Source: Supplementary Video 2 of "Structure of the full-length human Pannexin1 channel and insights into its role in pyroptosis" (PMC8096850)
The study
The authors determine the structure of human Pannexin1 (PANX1), a large-pore membrane channel that passes ATP and small molecules, and test its function in macrophages derived from the human THP-1 monocytic cell line (differentiated with PMA), using shRNA knockdown and overexpressed mutants.

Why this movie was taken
It is one of three movies (S1-3) of control macrophages, carrying a scrambled shRNA, for comparison with PANX1 knockdown cells in other movies. The cells were given opsonised pHrodo Red E. coli bioparticles (20 µg/ml in the methods). Single panel: IncuCyte S3 transmitted-light (phase-contrast) images, 10× objective, with a red channel for pHrodo, a dye that fluoresces more brightly in acidic compartments. The supplement says imaging began 10 h after phagocytosis, with one image per hour for 3 days, played at 3 frames per second. The printed clock runs from 0d 0h 0m to 2d 23h 30m. No scale is given. Unsure: whether R848 was also added, and how the three control movies differ.

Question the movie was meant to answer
What happens over three days to the shape and state of control macrophages, and to the red signal, after bioparticle uptake?

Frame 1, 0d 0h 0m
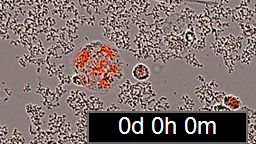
These are human macrophages, made from THP-1 monocytes with PMA, dealing with a meal of opsonised E. coli particles. In macrophages generally, Fc and complement receptors grip opsonised prey, actin drives the membrane around it, and the phagosome then fuses with lysosomes while the V-ATPase pumps in protons. pHrodo brightens in that acid, so it reports particles in acidified compartments rather than particle number. PANX1 in the plasma membrane can release ATP, a danger signal to neighbouring cells, and caspase cleavage opens it during apoptosis. These cells carry scrambled shRNA and should keep their PANX1, so the movie sets the baseline for how loaded macrophages change or die over three days.

At clock zero, reportedly about 10 h after phagocytosis, uptake and acidification are already well established. One very large, round macrophage is packed with grains and glows in several patches, with a thin, clear margin of cytoplasm around them; it is probably broadly spread, though swelling is possible from one frame. Two small, rounded cells also carry signal, one strongly and one weakly, so particle load or acidification differs between cells. The dense clumps outside are probably uneaten bioparticles, dim because the medium is near neutral, leaving plenty of prey available.

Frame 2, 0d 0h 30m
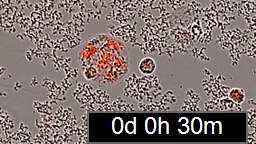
The large macrophage holds its acid load steady while a small rounded body at its edge moves inward. The whole field has shifted together, so only changes relative to neighbours count. Half an hour ago this body sat on the macrophage's rim; now it lies within the cell's outline as a dark-edged ring with some pHrodo signal. The macrophage may be drawing in a small or dying cell, which would be efferocytosis, but the body could instead be crawling over or under it, and a single optical view cannot separate these. Its signal could also come from phagosomes above or below it.

The macrophage keeps its diameter, clear margin and patchy pHrodo pattern, so there is no sign of rapid swelling or loss of phagosomal acidity. The strongly loaded small cell becomes rounder, probably by retracting or shifting its cortex, while the weakly loaded one stays round. Most particle clumps keep their shapes, but one below the large cell, on the side away from the small cells, visibly bends and shifts within this half hour. An unseen phagocyte may already be pulling it, or the clump may simply be loose.

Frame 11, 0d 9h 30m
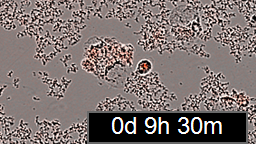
The large macrophage has died, most likely by lysis. It stayed round and strongly acidified until about 5h 30m. By 6h 30m its clear margin was breaking up and about a quarter of its pHrodo signal had gone, and within the next hour it collapsed into a ragged particle mass beside a pale, nearly empty remnant. The signal more than halved in that hour and is now about a fifth to a quarter of its starting level, as expected if phagosomes and plasma membrane leak and the proton gradients run down. Bleaching fits poorly, since the strongly loaded small cell held its signal until 7h 30m. The form resembles necrosis or pyroptosis more than tidy apoptotic fragmentation, but no death marker was used.

That strongly loaded cell loses its compact outline and dims after 7h 30m, through death or spreading. Particles below the large macrophage gain signal, then leave bare ground, and another faintly pHrodo-positive patch shifts into the clump beyond the small round cell by 3h 30m and stays there. Moving macrophages are probably sweeping particles along. The small body hovers in and out at the large cell's rim until the collapse, so crawling now seems likelier than efferocytosis.

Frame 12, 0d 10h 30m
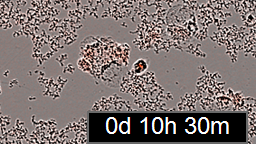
The dead macrophage is now inert: its particle mass and pale remnant keep their outlines over this hour, and its faint pHrodo signal barely changes. The collapse and main loss of acidity were therefore fast, and what follows is slow. The remaining glow could come from a few intact acidic vesicles or from pHrodo's weak fluorescence near neutral pH. No neighbour visibly clears the corpse yet, so its particles remain as debris.

The small rounded cell beside it stays in place but its smooth, round edge becomes slightly angular, with a faint veil of membrane still on its free side. Its cortex is probably remodelling, either to begin spreading or as an early sign of injury. It still holds a bright pHrodo core, though in a narrower streak, so at least some phagosomes remain acidic and there is no sign of lysis. The particle clump it touches is not noticeably eaten.

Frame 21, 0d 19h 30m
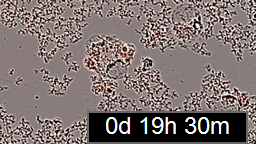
The small rounded macrophage dies too, so the angular edge and faint veil seen at 10h 30m were probably early injury rather than spreading. By 11h 30m it has shrunk, with a pale bubble of membrane on its free side, and its pHrodo core has dimmed; the signal is almost gone by 14h 30m to 15h 30m, leaving a small, dark, ragged remnant. Ballooning membrane and lost acidity suggest another lytic death, although secondary necrosis after apoptosis could look similar.

A third, particle-loaded body with faintly pHrodo-positive cargo comes into view at 14h 30m, travels more than the large cell's former diameter across the bare ground by 15h 30m, reaches the large corpse an hour later, then largely stays there. It is probably a crawling macrophage, but it shows no spread leading edge, and at hourly intervals a loose body carried by the medium would look the same. ATP and other molecules from dying cells can attract macrophages, but this one comes hours after the large cell's collapse and may have met it by chance. The corpse's particle mass is not visibly reduced, so contact has not become clearance.

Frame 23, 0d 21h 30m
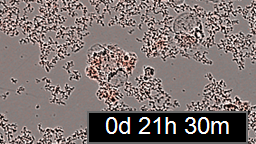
The system is nearly still for these two hours, with dead material persisting and slow movement in one particle-loaded patch. The pHrodo-positive cluster just below the large corpse's pale remnant draws in its outer edge and shifts slightly closer to the remnant, a change that progresses over both hours beyond the drift shared by the whole field. A living macrophage may be pulling its cargo along by actomyosin contraction, although no clear cell border is visible and passive dragging by a hidden neighbour is possible.

The cluster keeps its patchy pHrodo signal, and the particle mass above also stays lit without obvious dimming. Both, however, are no brighter than the large cell was left after its lysis. A few acidic phagosomes in attached macrophages could give this level, but so could residual dye fluorescence, so it does not show that acidification is maintained. The pale remnant and the small dead cell's ragged remains persist, so neither is visibly cleared. Contact with a corpse is still not efficient efferocytosis here, perhaps because these phagocytes are already heavily loaded.

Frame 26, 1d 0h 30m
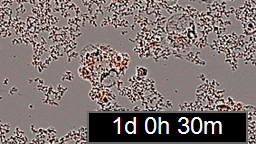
The dead macrophage keeps breaking down slowly, while living cells show little activity. Its pale remnant loses some of its free rim and narrows slightly, mostly between 22h 30m and 23h 30m, and does not recover. A leaking membrane ghost would probably sag like this as its cortex gives way. A neighbour nibbling at it is possible, but no phagocyte front is visible. Its particle mass and the small dead cell keep their form.

In the same hour, one of two tiny particle islands on the bare ground beyond the corpse disappears from its place, while its partner stays. A thinly spread macrophage may have dragged it off, or it may have come loose. Neither island shows clear pHrodo signal, so uptake is not demonstrated.

The cluster below the remnant stops drawing in and stays faintly lit, as does the corpse's mass. The earlier shift was therefore brief. The signal stays at the level left in lysed material, so it cannot show whether any attached cell still holds acidic compartments.

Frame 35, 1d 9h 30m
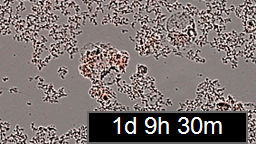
The macrophages have almost stopped moving, and their faint pHrodo signal neither rises nor falls. Over nine hours the mass around the large corpse and the cluster below it keep their outlines and patchy glow. Living, heavily loaded macrophages attached there could sustain this with the V-ATPase. However, the level is no higher than the large cell's lysis left, so the signal cannot prove that they are alive; residual dye may also fluoresce.

The corpse's pale remnant and the small dead cell persist, so clearance still has not begun visibly. A large, round, pale cell farther off keeps a closed outline, with pHrodo-positive grains at one side, while its free rim sinks inward slightly. This is slow deflation, and a closed balloon need not be alive: pyroptotic macrophages whose final membrane rupture is blocked stay ballooned after losing mitochondrial potential and ATP (PMC9754625).

Between 3h 30m and 5h 30m, a small particle group separates from the tip of a distant clump, hops sideways by 7h 30m and has gone by 8h 30m, while an island beside the corpse shifts away from it. Loosening in the medium is the likeliest cause, since neither gains clear pHrodo signal and no process is visible.

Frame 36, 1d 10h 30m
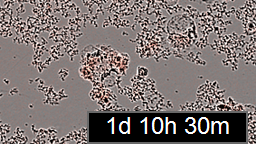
The system is essentially at rest for this hour. Once the drift shared by the whole field is discounted, the pHrodo-positive mass around the large corpse, the cluster below it and the pale, round cell farther off all keep their outlines and patchy glow. The small dead macrophage also keeps its compact, dark-edged form on top of its particle clump, which shows no new gap from feeding.

The stillness weakens the case for vigorous macrophages hidden in these masses, since active cells would usually ruffle, shift cargo or extend processes within an hour. Heavily loaded cells can nevertheless stay alive while barely moving, and hourly images would miss brief protrusions that retract. The steady glow suggests that no further abrupt loss of acidity, like that at the large cell's lysis, occurs here, but it cannot separate working phagosomes from residual dye in dead ones. No corpse is visibly cleared.

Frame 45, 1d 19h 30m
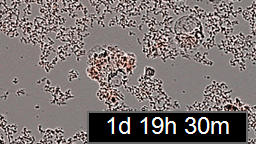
The macrophages stay almost motionless for another nine hours, and their faint pHrodo signal persists without a clear lasting fall. The lit mass around the large corpse and the cluster below it keep their outlines once shared drift is discounted. The pale, round cell farther off still has a closed rim, but that rim sinks inward a little further, so it is slowly deflating rather than fixed. The corpse's pale remnant and the small dead cell also remain, so no neighbour is visibly clearing them. Such long stillness makes active, foraging macrophages in these masses less likely. Stalled living cells could still keep phagosomes acidic, but residual dye in dead material, stabilised by cohesive debris, would look the same.

The one clear movement is that the particle island beside the corpse creeps back toward it, mostly late in the interval, after moving away earlier. It gains no clear pHrodo signal, so this is not evidence of feeding. The reversal fits a loosely attached clump shifting with the medium, although a thin, unseen macrophage process could be pulling it.

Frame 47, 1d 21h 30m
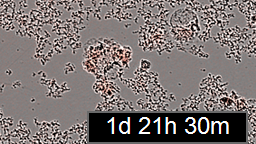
The macrophages remain stalled, and the dead material around them is still mechanically intact. Apart from the drift shared by the whole field, the large corpse's mass, the cluster below it and the pale, round cell keep their outlines and patchy pHrodo signal. The small dead cell still sits on its particle clump, with no new gap to suggest feeding. The corpse's pale remnant looks crisper and then softer from hour to hour, but keeps its size, so this is more likely focus than renewed breakdown.

One tiny particle island on the bare ground moves slightly away from its neighbour in the first hour, then holds its new spacing. It gains no clear pHrodo signal, so a loose clump slipping fits better than capture, though a thin process could have nudged it.

The drift exposes more of a compact, dark, faintly pHrodo-positive body at the lower clumps. It has lain there since the start, beside what is left of the strongly loaded small cell, and is probably a condensed macrophage or its remains. Its signal is little changed over these two hours, so this is not a new uptake event.

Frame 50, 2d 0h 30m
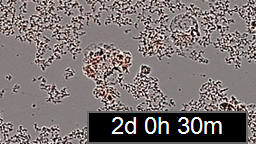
The macrophages stay stalled for another three hours, with no visible uptake, new death or corpse clearance. Once the drift shared by the whole field is discounted, the small dead cell remains fixed to its particle clump, which shows no new gap from feeding, and the large corpse's pale remnant keeps its size and arched rim. The pale, round cell farther off also keeps a closed outline, with pHrodo-positive grains still gathered on one side, so its contents are not visibly dispersing.

The pHrodo signal in the corpse's mass and the cluster below it stays patchy, varying slightly from hour to hour without a clear loss. Slow or arrested living phagocytes could still be keeping some cargo acidic, but residual dye in dead material explains the unchanging pattern equally well. The long stillness probably means that few phagocytes here can still forage, since uneaten particles remain plentiful, so lack of prey is an unlikely cause.

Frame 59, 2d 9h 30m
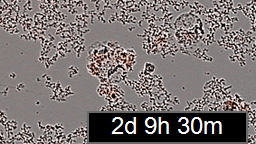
The macrophages stay stalled for another nine hours, with no visible uptake, new lysis or clearance. Once the shared drift is discounted, the large corpse's particle mass and the cluster below it keep their outlines. The corpse's pale remnant still lies under its dark arch, and the small dead cell remains on its particle clump. Debris this cohesive is probably held together by particles sticking to each other and to residual membrane. The pale, round cell is changing, however: its free rim has sunk inward and become darker, as if an emptying membrane balloon were slowly collapsing.

In the large corpse and the cluster the pHrodo signal stays patchy in the same places and shows only small hourly variation. If living phagocytes still maintained this acidity, their cargo would probably shift or their edges reshape over nine hours. The fixed pattern therefore favours arrested cells or residual dye in dead material, without excluding slow survivors.

The body at the lower clumps is the exception. Its pHrodo signal nearly doubles by 2d 7h 30m to 9h 30m while it turns less sharply dark and more granular. A surviving phagocyte may be acidifying its cargo late, but a change of shape or focus that spreads its contents into view could do the same.

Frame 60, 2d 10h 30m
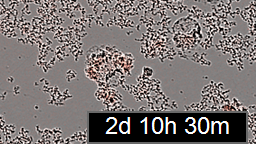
The macrophages show no visible activity in this hour: no uptake, no new lysis and no clearance of the dead. Once the shift shared by the whole field is discounted, the large corpse's mass, its pale remnant, the cluster below it and the pale, round cell all keep their form and patchy pHrodo signal, and the small dead cell stays fixed to its particle clump.

The isolated particles and small islands on the bare ground also keep their spacing, so no macrophage is visibly sweeping the open surface, although a brief protrusion between hourly images would be missed. The steady pHrodo signal still cannot separate arrested cells with acidic phagosomes from residual dye in dead material.

The pHrodo-positive body at the lower clumps has drifted partly behind the clock. What remains visible is still about as bright as an hour ago, but its suspected loosening can be neither confirmed nor dismissed here.

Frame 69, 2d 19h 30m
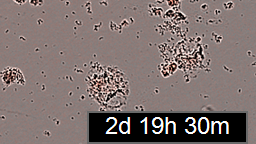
The macrophage culture has been physically disturbed, which matters more here than anything the cells did. Between 2d 11h 30m and 2d 12h 30m, within one imaging interval, the carpet of particle clumps vanishes, along with the small dead cell and the cluster below the large corpse, leaving scattered grains. Phagocytosis could hardly clear so much that fast after long stillness. The same thing happens in the same hour in the other control movies and in a knockdown movie, so handling of the whole plate, such as a wash or medium change, is the likely cause.

The large corpse survives with its dark arch and pale remnant, though it loses its side lobes and is left rounder, so its core is firmly anchored or cohesive. The pale, round cell also stays, but becomes ragged by 2d 15h 30m, probably as weakened membrane tears. A pHrodo-positive body joins its edge by then and persists. Other pHrodo-positive bodies appear and vanish from hour to hour, fitting loose cells or debris better than crawling macrophages. The background signal also doubles at the disturbance, so pHrodo intensity before and after cannot report acidity reliably.

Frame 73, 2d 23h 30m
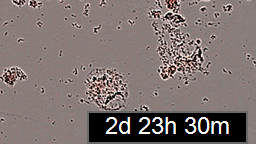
The corpses loosen passively, with no sign of feeding. A tuft of particles on the large corpse's rim stretches into a short stalk by 2d 20h 30m and is gone an hour later. The corpse's own outline beneath it does not change, so the tuft was probably loose debris that had settled there rather than part of the cell. Its dark arch, pale remnant and patchy pHrodo signal persist, probably held by residual membrane and cytoskeleton.

The ragged cell loses more of its outline by 2d 21h 30m, merging with a strand of grains from the clump above as its membrane probably continues to fail. The pHrodo-positive body at its edge stays put, while another, across the bare ground and already notched, tilts up its far arm between 2d 20h 30m and 2d 21h 30m; this could be slow remodelling by a survivor or shifting debris.

Over three days, these control macrophages show early acidic loading, two probable lytic deaths and then stalling, with no convincing clearance of corpses. PANX1's contribution cannot be judged from this movie alone.

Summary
Macrophages engulf opsonised prey and pump protons into the phagosomes, so pHrodo reports cargo in acid compartments. At clock zero, reportedly about 10 h after phagocytosis, a large, round macrophage is heavily loaded and brightly acidic, and two small, rounded cells carry less. The large cell holds this state until about 5h 30m. By 6h 30m its margin is breaking up and about a quarter of its signal is gone; by 7h 30m it has collapsed with about a third left, which suggests lysis. A small neighbour becomes angular at 10h 30m, shrinks with a membrane bubble by 11h 30m and is dark by 15h 30m. A third loaded body, probably a macrophage, crosses bare ground to the large corpse between 14h 30m and 16h 30m. From about 1d 0h 30m the masses barely move, faint signal persists at the level lysis left and no corpse is visibly cleared, while a pale, round cell slowly deflates. Between 2d 11h 30m and 2d 12h 30m most particles vanish, probably through plate handling. Afterwards the large corpse's core stays anchored and the pale cell becomes ragged.

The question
The movie answers the early part clearly: the large control macrophage goes from round and brightly pHrodo-positive (0d 0h 0m to 5h 30m) to a dim, ragged mass with a pale remnant (7h 30m), and a small cell follows by 15h 30m. The other two control movies also lose most of their bright signal, mainly between 7h 30m and 15h 30m, so this fate is not peculiar to one cell. In the one knockdown movie compared, a large macrophage stays bright, changes shape and fills with vacuoles over the same three days, although another cell there dies. Imaging alone therefore does not extinguish the signal, and the dim, fixed masses here probably contain mostly dead material, though a few slow survivors are possible. The disturbance makes late intensities unreliable. Few cells are followed and no death marker was used, so the death pathway, its rate and how PANX1 acts stay open.

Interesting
First, the pale, round cell is a faint, granular outline at clock zero and a clear balloon by 0d 11h 30m. Its free rim then sinks steadily toward its particle mass, by roughly a quarter up to 2d 11h 30m, and darkens. In the knockdown movie, a cell that loses its pHrodo within about an hour becomes a similar pale balloon, which then shrinks but stays closed. This cell is therefore probably a deflating ghost, perhaps lysed before imaging; a survivor with a giant vacuole is less likely. Confidence is moderate; propidium iodide, a mitochondrial potential dye and NINJ1 knockdown would test it.

Second, the large cell starts losing pHrodo signal while still round, an hour before it collapses. Lysosomal leakage could come first and trigger death, or the plasma membrane could already be permeable. Hourly images cannot order these. Imaging every minute with galectin-3 and a membrane-impermeant dye would.

Third, a loaded body reaches the corpse but does not visibly clear it. Saturated phagocytes, missing "eat-me" signals, or a body that was itself dead could explain this; confidence is low, from one contact. Annexin V staining, and adding unloaded macrophages carrying a different label, would separate these.

